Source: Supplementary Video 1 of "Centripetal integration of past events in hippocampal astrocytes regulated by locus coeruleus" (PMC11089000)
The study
The authors use two-photon calcium imaging in the hippocampus (area CA1) of awake, head-fixed adult mice, free to run on a treadmill for water rewards, to study how astrocyte calcium activity relates to behaviour, arousal and neuronal activity.

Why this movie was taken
It is part of the basic description of astrocyte activity during behaviour. One plane in the stratum oriens layer of CA1 is filmed through an implanted cannula window. Astrocytes carry the virally delivered calcium sensor GCaMP6s (GFAP promoter; greyscale, brighter when calcium rises); rare interneurons may also be labelled. The movie was denoised with a deep network, and some bright areas are saturated so that dim astrocyte processes can be seen. Single panel, field 600 × 600 µm. Recorded at 30.88 frames per second, shown at 10× speed; the printed clock runs from 0.3 to 282.3 s. Recordings were made in 140 s segments with short breaks. The mouse's behaviour is not shown, and its exact genotype is not stated for this movie.

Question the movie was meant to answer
When and where does calcium change in the astrocytes across the field in a behaving mouse?

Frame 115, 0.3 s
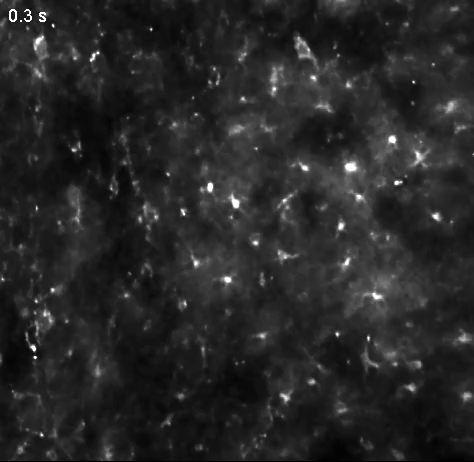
The system is a sheet of astrocytes in CA1 stratum oriens, the layer holding pyramidal-cell basal dendrites and interneurons, in an awake mouse. Each astrocyte has a small soma, a few thick branches and a dense halo of fine processes that contact synapses and blood vessels. From other work, neighbouring astrocytes occupy largely separate territories and are coupled by gap junctions. Their calcium rises mainly when Gq-coupled receptors, such as α1-adrenergic receptors driven by arousal-related noradrenaline, trigger IP3-dependent release from the endoplasmic reticulum. These signals can stay within a process or, over seconds, involve whole cells and many neighbours. The recording asks which pattern occurs, and when.

At this moment the network looks mostly quiet: scattered somata and stubby proximal branches stand out, while the fine processes between them give only a dim GCaMP6s signal. One astrocyte in the lower right has a fainter halo around its soma, perhaps modestly raised calcium in its territory or simply stronger expression. The brightest compact spots may likewise reflect sensor level, and the larger triangular cell near the top, with its dim centre, could be a labelled interneuron. In the close-up, beaded, elongated profiles possibly mark processes along vessels. A single frame cannot separate resting calcium from activity, so this serves as a provisional baseline.

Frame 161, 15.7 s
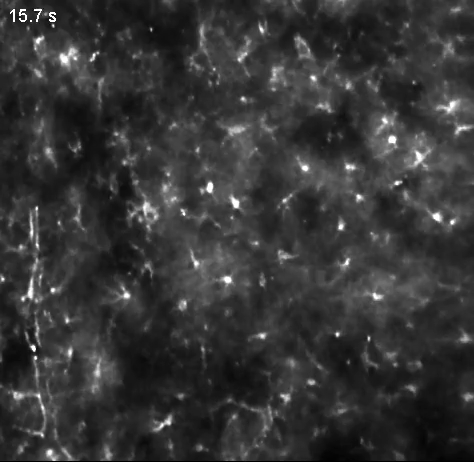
The astrocyte network is leaving its quiet state, with calcium rising in fine processes slightly ahead of cell bodies. For about 10 s the activity stays local: one cell below the triangular cell flares near 7.7 s and fades. From about 10-12 s, distant astrocytes brighten together, and the haze of fine processes leads. Paired strands flanking a probable vessel light up along their length, a nearby star-shaped astrocyte reveals its radiating branches while its soma also strengthens, and fine branches appear across much of the field by 15.7 s. The strands are probably perivascular endfeet, supporting the earlier vessel reading.

Such separated cells rising within seconds suggest a shared input, probably arousal-linked noradrenaline, more than a wave spreading from one cell. Cell bodies are already rising but lag the fine processes, though saturation could hide some of their rise. Two rounded cells near the vessel side fluctuate, then dim as the astrocytes brighten; they may be interneurons, or a small focus shift may contribute. One compact bright spot also faded within 5 s, so it was not simply high sensor expression.

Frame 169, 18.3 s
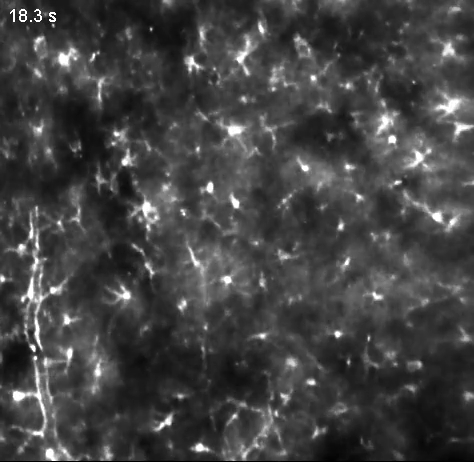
The calcium rise is now reaching astrocyte cell bodies, turning activity that began mainly in fine processes into whole-cell events. Near the vessel, one soma is already brighter at 17.0 s. By 18.3 s, cells near the opposite edge, several toward the top and the cell with a tangled arbor left of centre show bright somata continuous with thick branches. In about two thirds of measurable cells the zone 19-27 µm from the soma reaches half-height before the zone beside it, by a median of 0.7 s, which suggests inward spread, perhaps as IP3-driven release recruits stores closer to the soma. In cortical astrocytes, sensory responses likewise begin in the arbor and then reach the soma [PMC11649242].

Both vessel walls are now lined by nearly continuous signal, and short stalks join the strands to neighbouring somata, strengthening the endfoot reading.

Distant cell bodies mostly join within a window of about 2 s and their timing shows no gradient across the field, still favouring a shared input. Recruitment is uneven: many compact central somata change less, perhaps because they are saturated.

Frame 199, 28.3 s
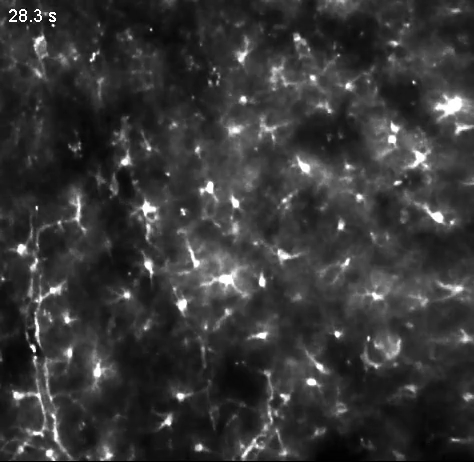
The astrocyte network passes its peak and begins to recover, but cells do so on different schedules. Average somatic signal peaks near 21.6 s and individual cells continue to join until about 24 s. The compact astrocyte near the centre then shows a bright soma, radiating branches and a hazy territory. The zone around its soma reaches half-height about 2 s after the average cell and peaks near 26 s, and its signal persists at 28.3 s. Its late rise corrects my suggestion that saturation might explain the unresponsive central somata: at least this one was simply delayed.

Meanwhile, early responders decline: the perivascular strands thin, the star-shaped astrocyte beside them loses its bright branches, and several cells toward the top fade. Diffuse process signal also falls by 28.3 s, while many somata stay bright. Thin processes probably clear calcium faster, with SERCA pumps refilling the endoplasmic reticulum and membrane transporters extruding the rest, whereas somata were recruited later and have less surface per volume. GCaMP6s's slow decay and saturation would also prolong the somatic signal.

Timing differences without a clear travelling front fit a shared drive with cell-specific latency. Small bright spots that ignore the astrocyte events keep their signal during this decline, so it is probably a real fall in calcium.

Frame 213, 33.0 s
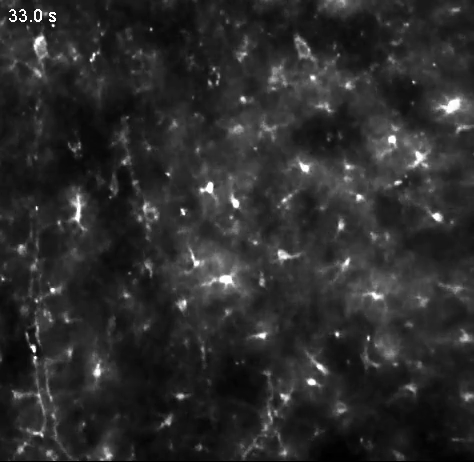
The astrocyte network is now in broad recovery, with calcium falling in cell bodies as well as processes. Between about 29 and 32 s, many somata beside the vessel and left of centre dim sharply, and the perivascular endfeet thin to faint, broken lines. The somatic persistence was therefore mostly a delay of a few seconds, probably reflecting later recruitment, slower clearance and GCaMP6s decay.

Recovery is still cell-specific. The late-recruited central astrocyte keeps a bright soma and hazy territory, while the branched process near the vessel's upper end goes further: its signal keeps climbing through 33.0 s as its connecting strand and nearly every neighbour fade. Release therefore probably continues locally there, rather than calcium equalising through gap junctions.

As its soma fades, the tangled cell left of centre reveals a small ring, possibly endfeet around a capillary cut in cross-section. The triangular cell and a rounded cell above the vessel regain clear outlines with dim centres. Nuclear exclusion of GCaMP would fit the interneuron idea. A return of the original focus is less likely, because small landmark spots did not dim near the peak.

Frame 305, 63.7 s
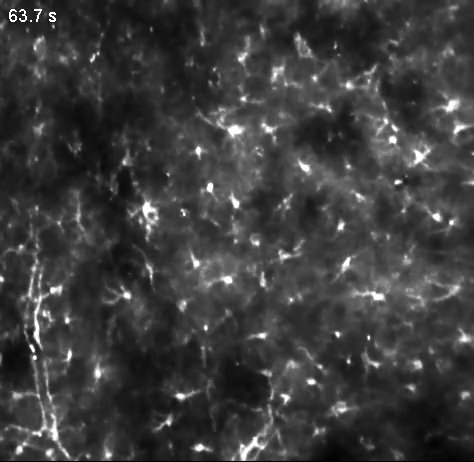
The astrocyte network completes its recovery, shows a low, partly shared rise, then enters a second strong widespread calcium event. By about 40 s most endfeet and branches are dim, including the branch near the vessel's upper end. From 42 to 57 s fine processes and many somata climb to roughly 30% of their first-event level. Within this weak rise the vessel's endfeet partly brighten around 48-53 s, the ring-bearing astrocyte strengthens, and one astrocyte toward the far side flares at 53 s, then declines. From about 61 s, endfeet along this vessel and a branched one near the bottom edge, plus branches and somata across the field, rise together, again favouring shared drive, probably noradrenergic arousal.

The ring-bearing astrocyte now shows a bright soma joined to its ring, supporting a capillary endfoot. The late-recruited central astrocyte and the vessel-end branch remain weaker than at 33 s; partial store depletion or IP3-receptor refractoriness could contribute, or they may simply respond later. The rounded cell above the vessel dims again, and small landmark spots unrelated to the astrocytes lose about a third of their signal at 61-66 s. A brief focus shift, perhaps from the mouse moving, therefore accompanies this onset and probably contributes to that dimming.

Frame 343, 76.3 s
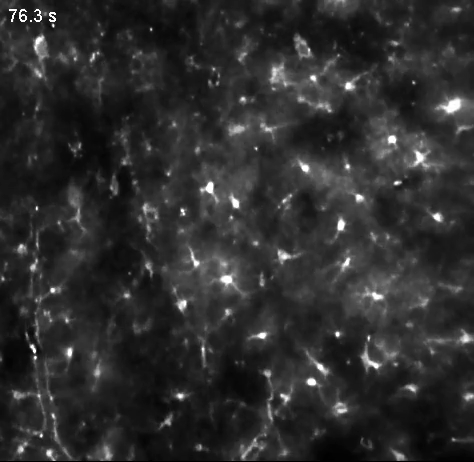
The astrocyte network carries its second event to a peak at about 67 s and then into fairly quick recovery. A few cells continue to strengthen until 70-72 s, then between roughly 72 and 76 s the endfeet along the vessel thin, the ring-bearing astrocyte loses its bright soma and the star-shaped cell beside the vessel fades.

Latency order partly repeats. The late-recruited central astrocyte peaks a few seconds after most cells and keeps a bright soma and hazy territory as others decline, and the vessel-end branch also outlasts the endfeet. Delay therefore explains the central cell's weak start better than the store depletion I suggested. Receptor density, local transmitter or store properties might set such delays.

From the ring-bearing cell, brightening reaches an elongated cell and then, together, a soma beyond it and a thin vertical process, completing a chain by 70.3 s, perhaps along a capillary. The ring-bearing end peaks and fades first. Local gap-junction spread is possible, but the joint rise of the last two elements favours graded latencies under shared drive.

The rounded cell above the vessel brightens again during recovery, as the small landmark spots also return, so focus shift and interneuron activity both remain possible.

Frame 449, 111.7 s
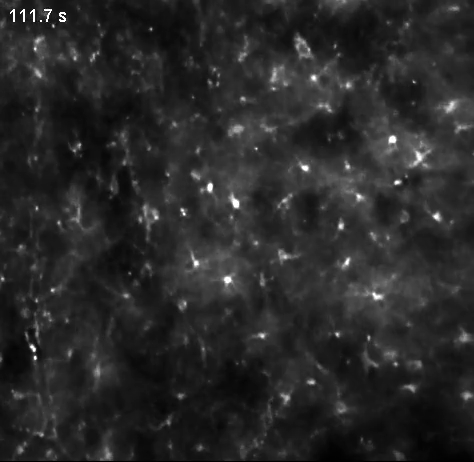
The astrocyte network finishes recovering from its second event, then produces a briefer, weaker third one that involves endfeet, branches and cell bodies to a similar, partial degree. By 82.3 s most branches and somata have dimmed. From about 84-88 s faint signal returns in fine processes and along the vessel, and by 94.3 s its endfeet are bright along much of their length, with nearby somata, the star-shaped astrocyte and branches near the bottom edge joining. The endfeet fade substantially by 105.7 s, and at 111.7 s the network is mostly quiet.

The elongated cell and soma of the earlier chain respond only weakly, and the central astrocyte rises modestly without a clear late surge. Weaker input or incomplete store and IP3-receptor recovery could explain this. In cortical astrocytes the soma responds once about 23% of the arbor's domains are active [PMC11649242], so a weaker drive should recruit fewer somata.

Small landmark spots dim by about 30% at 83-90 s, before the peak and while the field is still near its darkest. The rounded cell above the vessel dims with them, is bright by 94.3 s, then dims again at 111.7 s without a landmark change. A brief focus shift, perhaps from movement, thus coincides with the onset, while the later dimming is probably the cell's own activity.

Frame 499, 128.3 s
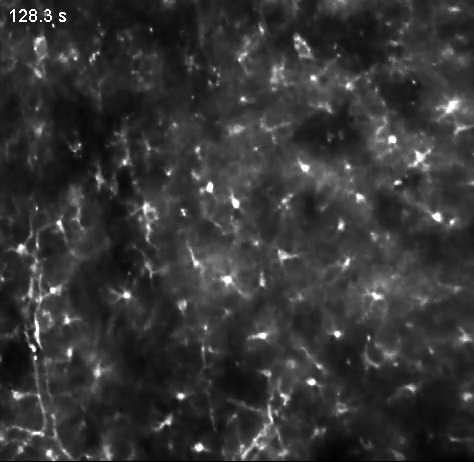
The astrocyte network enters a fourth widespread calcium event, this time with a slow, stepwise build-up over about 15 s. Endfeet at the vessel's upper end brighten from 114.3 s and peak near 117-120 s, those further along climb gradually, and somata on connecting stalks are strong by 125.7-128.3 s. Cell bodies are not simply last: the average soma starts to rise near 114 s, and the star-shaped cell's soma climbs at least as early as its branches. In the ring-bearing astrocyte the ring is outlined at rest but gains little until the soma is clearly rising. Across many cells, however, the outer territory still leads the zone beside the soma by 2-3 s, so inward recruitment remains likely overall. By 128.3 s somata and branches are raised across the field, including the branched endfoot near the bottom edge, while the earliest endfeet already fade. Onsets run slightly later toward the bottom edge, so a slowly graded input or limited spread may add to the shared drive.

Somatic recruitment is about as strong as in the third event but slower, which suggests a weaker, more sustained input.

The rounded cell above the vessel fills brightly at 114.3-117.0 s, then dims before the astrocytes peak. Because neither the triangular cell nor small landmark spots show a matching change, true interneuron calcium activity now seems likelier than focus shift.

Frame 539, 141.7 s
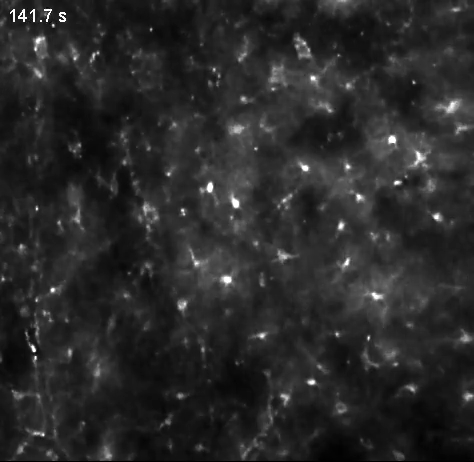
The astrocyte network carries its fourth event to a peak at about 129-130 s, then recovers over roughly 10 s, again on cell-specific schedules. The star-shaped astrocyte beside the vessel is among the first to fade, dimming by 133 s. The ring-bearing astrocyte keeps a bright soma until about 135 s before only its ring stands out. Endfeet along the vessel thin to broken lines, one stalked soma and its connecting process outlasting many neighbours. The central astrocyte and another hazy cell toward the far side remain bright at 141.7 s, whereas the vessel-end branch brightened only modestly near 130 s and is back to its resting level by about 139 s. Such recurring order probably reflects stable differences in receptors, stores or calcium clearance.

The chain's far soma again peaks late, around 135-137 s, but the vertical process was already raised at 128.3 s and the elongated cell fades before the ring-bearing one. That weakens my suggestion of cell-to-cell spread and favours individual latencies.

The rounded cell above the vessel fills again at 130.3 s, near the astrocyte peak, so its activity has no fixed phase.

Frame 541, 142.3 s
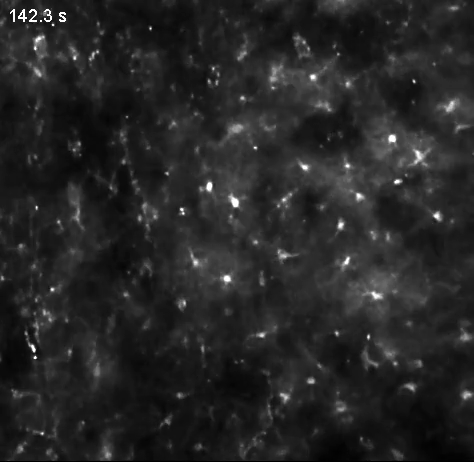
The astrocyte network appears to jump forward in its recovery: most structures still raised at 141.7 s are dimmer 0.6 s later on the clock, with no new widespread rise. The drop falls mainly on the cells and processes that were slow to recover, including the chain's far soma, the ring-bearing astrocyte, the stalked soma and its process to the vessel, and the endfeet along the vessel and near the bottom edge. The central astrocyte's surround falls too, although its soma and the hazy cell toward the far side still stand out. Fluorescence falling so far in 0.6 s would outpace the seconds-long decays seen before, so the 140 s segments probably join here and these cells cleared calcium during the unfilmed gap.

The whole image also steps by about 1 µm and then stays offset. This repositioning, perhaps with a small change of focal plane, probably explains local sharpening, such as a crisper X of branches in another astrocyte and a more complete small ring near the top. Two or three spots brighten against the trend, including one rounded cell beside the vessel, as expected if activity also moved on.

Because the gap's length is unknown, the recovery of these slow cells cannot be timed across it.

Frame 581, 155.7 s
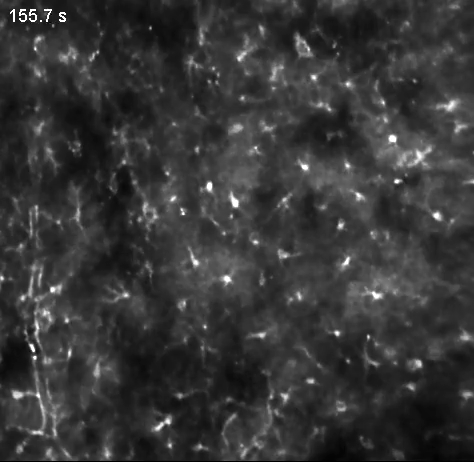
The astrocyte network rests for about 10 s, then enters a fifth widespread calcium event, with a much sharper onset than the fourth. Through 151.7 s endfeet and most branches stay dim. By 153.0 s the lower endfeet and a hazy astrocyte beside the vessel are slightly raised, and by 155.7 s the endfeet along most of the vessel, a stalked soma, the star-shaped astrocyte's branches and processes near the top and bottom edges are bright together. No front is resolved, so a stronger or more synchronous shared input, probably noradrenergic, fits best, with IP3-driven release then amplifying it.

The central astrocyte and the hazy cell toward the far side still stand out during the rest, but both have settled to about the lowest levels of the recording so far. Their earlier brightness was therefore largely slow clearance, and what remains is resting signal, which high sensor expression could explain.

As the event starts, the rounded cell above the vessel and the small ring near the top both lose outline, and small landmark spots that ignore astrocyte events dim by about 20%. A brief focus shift, perhaps from the mouse moving, therefore accompanies the onset, although it cannot explain such widespread brightening.

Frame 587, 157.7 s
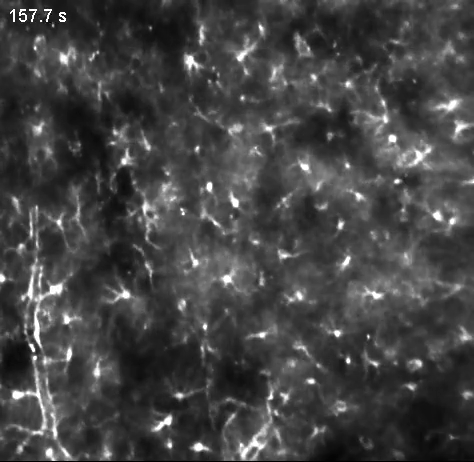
The astrocyte network drives its fifth event from processes into whole cells within about 2 s, faster than in the slowly building fourth event. Calcium climbs steadily along the vessel endfeet, and the stalked soma and its stalk now form one continuous bright structure. The star-shaped astrocyte's branches were lit first and its soma then strengthens, again fitting inward recruitment. A small astrocyte near the vessel's upper end reveals its soma and radiating branches, while somata toward the top and the branched endfoot near the bottom edge brighten almost together.

The ring-bearing astrocyte, the elongated cell beyond it and the thin vertical process rise together by 157.0 s, further weakening cell-to-cell spread and favouring shared drive, probably noradrenergic.

The central astrocyte has begun to respond too. Its outer territory rises in step with the network, while the zone beside its soma lags, so calcium probably has not yet filled the whole cell. The hazy astrocyte beside the vessel also keeps brightening. The rise is therefore close to universal: almost no structure in the field loses signal in these 2 s.

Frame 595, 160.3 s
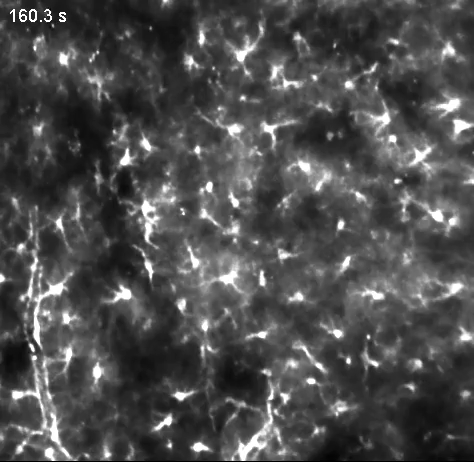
The astrocyte network is now in the whole-cell phase of its fifth event, with calcium moving from fine processes and endfeet to cell bodies. Over 2.7 s, somata and thick branches strengthen steadily toward the top, the far side and left of centre, while endfeet along part of the upper vessel level off or begin to thin. The ring-bearing astrocyte's soma and the elongated cell beyond it continue to brighten together. The star-shaped cell is near its maximum in soma and branches alike, its branches starting to level off as the soma still climbs. Across the field, the zone beside the soma trails the outer territory by about 1.3 s in most cells, which fits inward recruitment.

The central astrocyte shows that its high resting signal still leaves room to respond: around 159 s the zone beside its soma brightens about 2 s after its own outer territory and after the average cell. It is again a late responder, which favours a stable, cell-specific latency.

The triangular cell and a rounded cell on the far side lose signal or outline as a neighbouring ring gives way to an X of branches. Small landmark spots also remain dimmed, so a focus shift probably contributes locally, but cannot easily explain such widespread somatic brightening.

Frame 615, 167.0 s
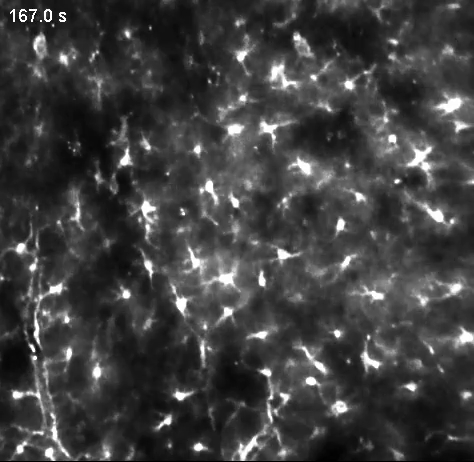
The astrocyte network passes the peak of its fifth event and enters a staggered recovery, with late cells still joining as early ones clear calcium. Endfeet along the upper vessel thin, the small astrocyte beside them almost disappears, and the star-shaped cell loses its branches by about 165 s but keeps a compact bright soma, again consistent with faster clearance from processes. Diffuse process signal also falls across the field.

Meanwhile the chain's far soma brightens from about 161 to 164 s and stays bright, and a neighbour below the central astrocyte lights up with its branches. The far soma lagged in earlier events too, which favours a stable latency over a passing wave. The ring-bearing and central astrocytes keep bright somata, and a soma near the vessel's upper end strengthens as adjacent endfeet fade.

The triangular cell and the rounded cell above the vessel regain dim-centred outlines together, so returning focus probably contributes to some appearances and losses, weakening my preference for interneuron activity in the rounded cell.

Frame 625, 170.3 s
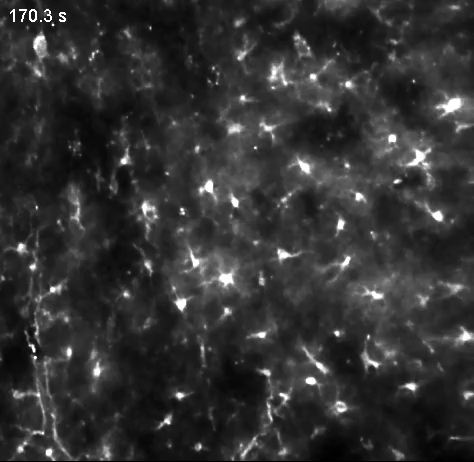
The astrocyte network moves into broad recovery from its fifth event, with calcium now falling in cell bodies as well as processes, most steeply between about 167.7 and 169.0 s. Endfeet along the vessel and the branched one near the bottom edge thin, diffuse process signal drops, and the star-shaped cell's soma dims. The ring-bearing astrocyte's soma fades to expose its ring, and the elongated cell and vertical process of the chain weaken.

The chain's far soma and the central astrocyte stay bright, although the latter's branches and hazy territory shrink. The neighbour below it, another late joiner, has already dimmed, so late recruitment does not by itself mean slow recovery. Duration probably also depends on each cell's continuing IP3-driven release and its SERCA and membrane clearance.

The rounded cell above the vessel fills while the triangular cell dims. These opposite changes make interneuron activity plausible again for the rounded cell, though a tilted focus shift is not excluded.

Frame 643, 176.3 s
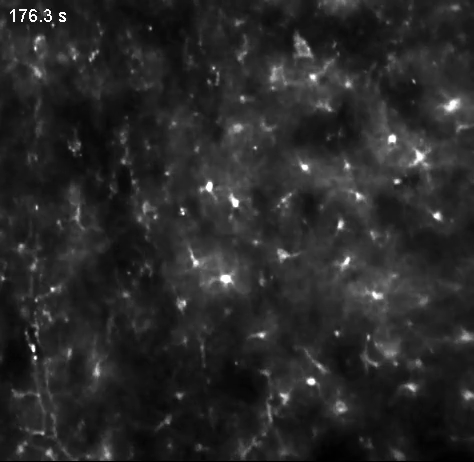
The astrocyte network clears most of its remaining calcium from the fifth event, in a smooth decline over about 6 s with no new shared rise. Endfeet thin along the vessel, the branched endfoot near the bottom edge weakens, and many somata shrink to faint spots, as expected if SERCA and membrane extrusion now outpace IP3-driven release.

The chain's far soma, bright at 170.3 s, is clearly fading by 173 s and dim by 176.3 s. Its late peak was thus followed by recovery within seconds. The elongated cell nearly disappears and the ring-bearing astrocyte keeps only a patchy ring. The central astrocyte is declining too, but its soma and hazy territory remain well above the level they held before this event, so it is still clearing calcium slowly rather than resting at a high level.

Against this trend, a hazy astrocyte territory toward the lower far side brightens from about 173 s, probably a local event independent of the shared drive.

The rounded cell above the vessel loses its filled signal over several seconds while the triangular cell strengthens, compatible with interneuron calcium decay, though tilted focus remains possible.

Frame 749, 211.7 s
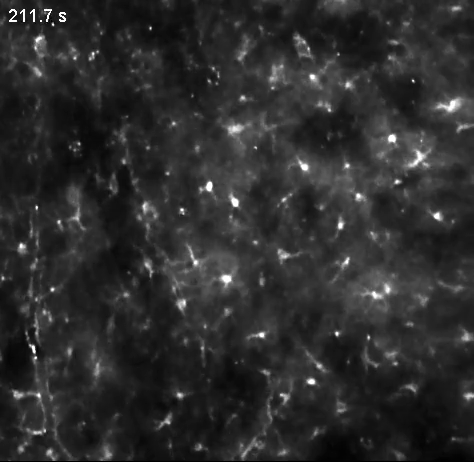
The astrocyte network rests until about 188 s, then produces a sixth, slower and weaker event with low plateaus in processes and cell bodies. Upper vessel endfeet are raised by 187.7 s, and by 194.3 s they are bright along much of the vessel with the stalked soma. They thin after 199.7 s, just as lower endfeet and the branched endfoot near the bottom edge strengthen toward 206-209 s. Many distant somata change little, suggesting modest shared drive that rarely triggers strong whole-cell release.

Along the chain, the ring-bearing astrocyte peaks near 199.7 s, the elongated cell is bright by 205.7 s and the far soma is strongest at 211.7 s, with fine strands now linking these last two. This order revives local spread as a possibility, although the fifth event's joint onset still favours individual latencies.

The central astrocyte finishes its slow clearance at about 188-191 s; its soma and branches brighten again by 211.7 s, late as before. The local hazy territory on the lower far side has faded by 187.7 s. The rounded cell above the vessel fills at 182.3 s amid astrocyte quiet and with landmark spots steady, supporting independent interneuron activity.

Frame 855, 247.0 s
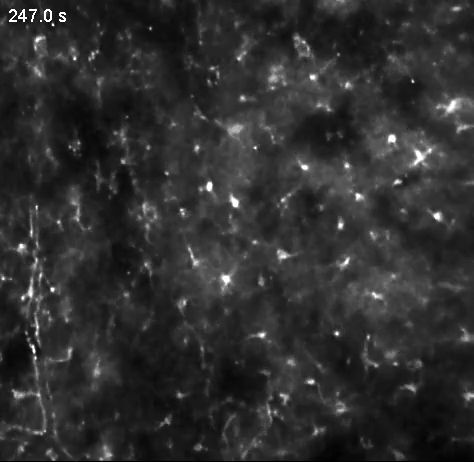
The astrocyte network finishes its sixth event, shows low activity for about 25 s, then begins a seventh rise led by fine processes and perivascular endfeet. The chain's elongated cell fades by 217.7 s, its linking strands disappear and the far soma dims by 223.7 s. The sequence is not renewed, so it still fits individual latencies as well as local spread. During this quieter period the star-shaped astrocyte, between the vessel and the chain, brightens in its soma and branches around 220-229 s, then fades by 235.7 s. Fine processes, part of the vessel's endfeet and the neighbour below the central astrocyte rise slightly at the same time. The star-shaped cell was therefore probably not acting alone but was the strongest responder to weak, patchy drive, or had added local IP3-driven release.

From about 241 s, and mainly after 245 s, endfeet brighten along most of the visible vessel, with a side process and the branch beyond its lower stalk. Processes toward the top and near the bottom edge also emerge, suggesting shared drive, although most somata have not strengthened.

The central astrocyte keeps a hazy territory through about 235.7 s, again recovering slowly. The triangular and rounded cells dim together near the new onset, while landmark spots dim only slightly, so focus shift contributes little there.

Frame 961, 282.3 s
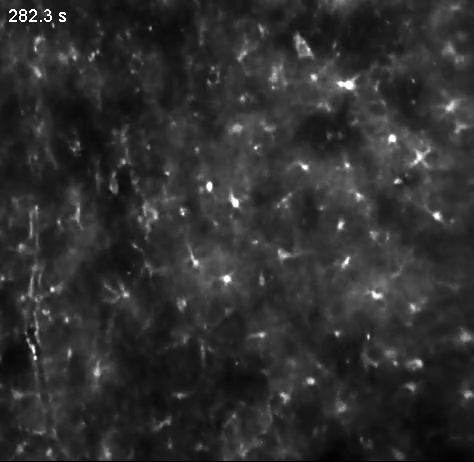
The astrocyte network carries its seventh event into whole cells, recovers over about 15 s, then begins another rise as the movie ends. Upper vessel endfeet are strong at 253.0 s with the small astrocyte beside them. By 258.3 s both weaken while lower endfeet, the branched endfoot near the bottom edge and many somata are still bright just after their peak near 255 s. This staggering could be spread along the vessel or local latency; the fifth event, where lower endfeet led slightly, favours latency.

The ring-bearing astrocyte's soma, the chain's far soma and the vertical process are bright together at 258.3 s, so the sixth event's slow sequence is not obligatory. The central astrocyte again peaks late, at about 258-263 s, and is still hazy at 276.3 s, when most endfeet are dim.

From about 279 s fine-process signal climbs across the field. At 282.3 s upper endfeet and the star-shaped astrocyte's branches are bright, and one astrocyte below the triangular cell flares in its soma. Most somata stay unchanged, which fits the early, process-led phase of another shared, probably noradrenergic, event. Landmark spots dim and the rounded cell loses signal, as at some earlier onsets, so a brief focus shift, perhaps from movement, probably accompanies it.

